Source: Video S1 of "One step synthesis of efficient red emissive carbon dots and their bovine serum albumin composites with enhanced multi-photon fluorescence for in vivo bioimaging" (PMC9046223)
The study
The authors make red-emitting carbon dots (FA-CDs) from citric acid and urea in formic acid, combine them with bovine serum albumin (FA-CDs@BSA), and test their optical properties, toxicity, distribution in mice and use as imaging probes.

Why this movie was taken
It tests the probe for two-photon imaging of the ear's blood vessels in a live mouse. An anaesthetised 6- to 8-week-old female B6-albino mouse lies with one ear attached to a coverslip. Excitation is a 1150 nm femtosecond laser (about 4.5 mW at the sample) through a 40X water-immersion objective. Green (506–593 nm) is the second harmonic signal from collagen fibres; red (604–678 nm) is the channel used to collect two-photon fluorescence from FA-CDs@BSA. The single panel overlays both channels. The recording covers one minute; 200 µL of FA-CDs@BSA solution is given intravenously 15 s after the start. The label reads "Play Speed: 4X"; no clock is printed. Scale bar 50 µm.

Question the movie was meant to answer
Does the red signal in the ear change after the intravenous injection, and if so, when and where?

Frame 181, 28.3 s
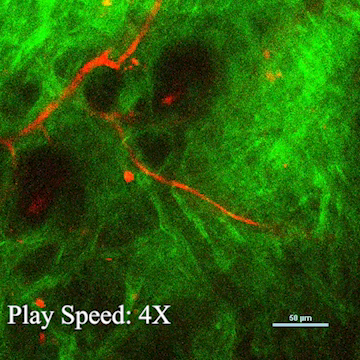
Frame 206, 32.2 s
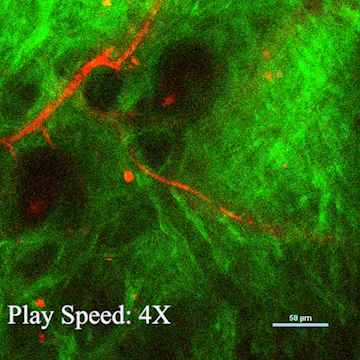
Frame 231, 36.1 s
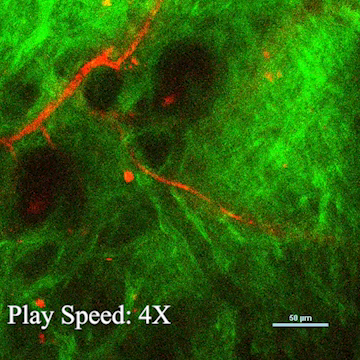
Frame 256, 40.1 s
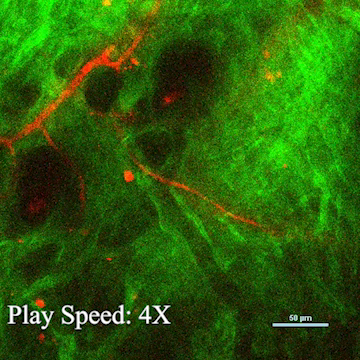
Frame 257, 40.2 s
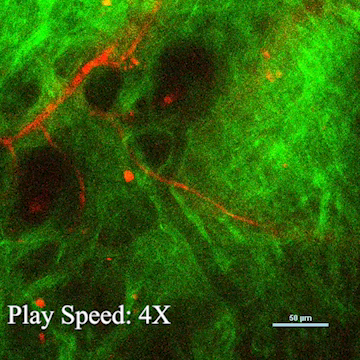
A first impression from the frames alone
Diffuse probe signal accumulates in the dermis while the microvessels fade. After the larger vessel fills, a diffuse signal in the dermis grows through nearly every new view. The capillary and upper limb lose contrast over the same period, and the follicle interiors and rounded gap gain little. Dilution of probe in blood, or photobleaching, would dim the lumens but would not brighten tissue. Healthy skin endothelium normally holds back most albumin for much longer than tens of seconds. Inference: part of the fluorescence, either free carbon dots or the albumin complex, leaves the vessels quickly. Leakage through postcapillary venules or injection-induced permeability would fit. This would limit the use of the probe as a purely vascular label.

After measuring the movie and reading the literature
Blood-vessel dye seems to seep into ear skin
In one recording of one living mouse, a glowing carbon-dot and albumin mixture injected to mark blood vessels also lit up part of the surrounding ear skin while the vessels dimmed, most likely because some of it leaked out.

This movie cannot prove leak: it has no z-stack, no large tracer beside the probe and no control injection. It is one field in one mouse, and its 383 frames are only 15 separate views.

What is seen is solid. The capillary fills in view 7 and a larger vessel in view 8. At that point red also rises everywhere by about 15 grey levels, even inside a follicle, so I removed that offset. What remains is regional. Of 129 upper-right tissue tiles, 97 brighten by more than 10 levels by the end; elsewhere 34 of 142 do, and in the lower field 11 of 59. Mid-dermis climbs from 3 to 34 levels. Follicle, gaps, lower dermis and the brightest collagen gain only 3 to 8. Three of three measured lumens fade: capillary to 51, limb to 63, trunk to 85 percent. A smaller loop does not fade steadily.

Leak is the likelier reading, at about 0.75. Beside the trunk the halo broadens: its outer-to-inner ratio grows from 0.11 to 0.42, in 7 of 9 blocks along the vessel. The upper-right band widens from 25 to 59 um, and the round gap stays dark within the glow.

Several measurements go the other way or do not help. A fixed pattern that only brightens fits the right dermis well (97.3 percent). The diffusion fit wins only for some choices of vessel edge. Tissue close to the trunk jumps in one view and then levels off, as a neighbouring venule out of plane would. Distant tiles lag only weakly (rho 0.22), and the follicle's edge is gradual. Four of nine autofluorescent spots dim by 13 to 36 percent, so drift or bleaching may explain part of the lumen fading, and first-pass dilution may explain more. Fading is therefore not evidence that the lost probe is what appears in the dermis.

The first reader's premise is too strict. PMC9339680, which shares an author and microscope model with the source, shows 40 to 150 kDa dextrans leaking at ear postcapillary venules within about a minute. An albumin-sized probe doing so would be a new case of a known kind. Which species escapes, and from which vessel, is untested.

The source text does not mention the glow and Fig 8c stops at 15 s. Fig S5, the 40 min ear image, could not be displayed. The modest message: in this field the probe did not look purely vascular beyond the first views.

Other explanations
1. Vessels just out of plane filling late. Main cause 0.18; contributor to the band core and first 10 um beside the trunk about 0.5. For: the halo jumps in one view (8 to 9), as a companion venule would; the flank near the trunk then plateaus; fixed-pattern power 97.3 percent; the red edge of the upper follicle is gradual, with the inside also rising. Against: band widening to 59 um, rising outer/inner ratio, dark gap, tissue rising while visible lumens fade.

2. Display gain, room light or baseline. 0.02. Explains the step at view 8, not the regional rise. Small rises in every control region (up to 7 levels) may be this, scatter or slow leak.

3. SHG bleed-through. 0.01. Against it: rise correlates with SHG over tiles (rho 0.56), which speaks for it, but SHG itself does not increase and top-left bright collagen gains only 3.8 levels. The correlation more simply reflects collagen-rich tissue being where the glow is.

4. Focus drift or bleaching as partial cause of lumen fading. 0.35: 4 of 9 autofluorescent spots lose 13-36 percent, comparable with the limb and trunk loss, less than the capillary loss. Neither would brighten dermis. First-pass bolus and dilution are equally ordinary.

5. Which species leaves. Intact complex, free dots, or dots rebound to tissue albumin cannot be separated. Bare dots are about 15-fold dimmer under two-photon excitation (Fig 5d-f). Apparent rate 0.004-0.010 per s (file clock) against 0.00128 for 70 kDa and 0.00344 for 40 kDa dextran in BALB/c; a fourfold slower clock removes most of that gap, and display scaling is unknown.

6. Injection- or anaesthesia-induced permeability, as cause within the leak account. 0.15; no control.

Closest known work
NEAREST, opened: PMC9339680. Two-photon mouse ear imaging, Nikon A1MP with 40X NA 1.15, by authors including Tzu-Ming Liu, also an author here. 40, 70 and 150 kDa dextrans leak at postcapillary venules in BALB/c, with a similar size trend in C57BL/6-c2J and ICR; 2000 kDa mostly stays in. Same: tissue, method, time scale, diffuse rise beside selected vessels; C57BL/6-c2J is probably the same albino line (inference). Differs: dextran; vessel signal reaches a plateau, while here lumens fade. LEFT AS NEW: only that a carbon-dot/albumin probe gives a similar picture, in one field, with simultaneous lumen fading.

PMC3671357 (Egawa 2013): could not be opened; known only as cited in PMC9339680.

PMC3581585 (opened, passages): basal and VEGF leak of 155 kDa dextran in surgically exposed ear dermis over 30 min.

PMC5914133 (opened, passages): AIE dots in mouse ear vessels; passages returned give no leak measurement.

PMC6321227 (abstract only): ultrasmall quantum dots used as long-circulating vascular label in liver.

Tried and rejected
Frames were not counted as samples: 8 held views. Raw red rise was rejected because of the offset at view 8. Lateral drift, saturation and SHG bleed-through were measured and do not explain the rise; axial drift could not be excluded (4 of 9 spots dim). The SVD test could not separate fixed out-of-plane vessels from spread. The diffusion fit (D 7.6-9.2 um2/s on the file clock) depends on the chosen vessel edge. The fixed-threshold front (4.7 to about 26 um) was dropped as main evidence because brightening alone moves it; half-height and ratio are used instead. The time-lag test over tiles is weak (rho 0.22). Leak from the capillary itself is unsupported on its north side, where glow is flat and rises toward the upper-right band. Correction to my first draft: D=8.1 in a check was printed directly, not as a logarithm, and follicle-edge sharpness turned out gradual, so only the round gap is kept as a dark silhouette.

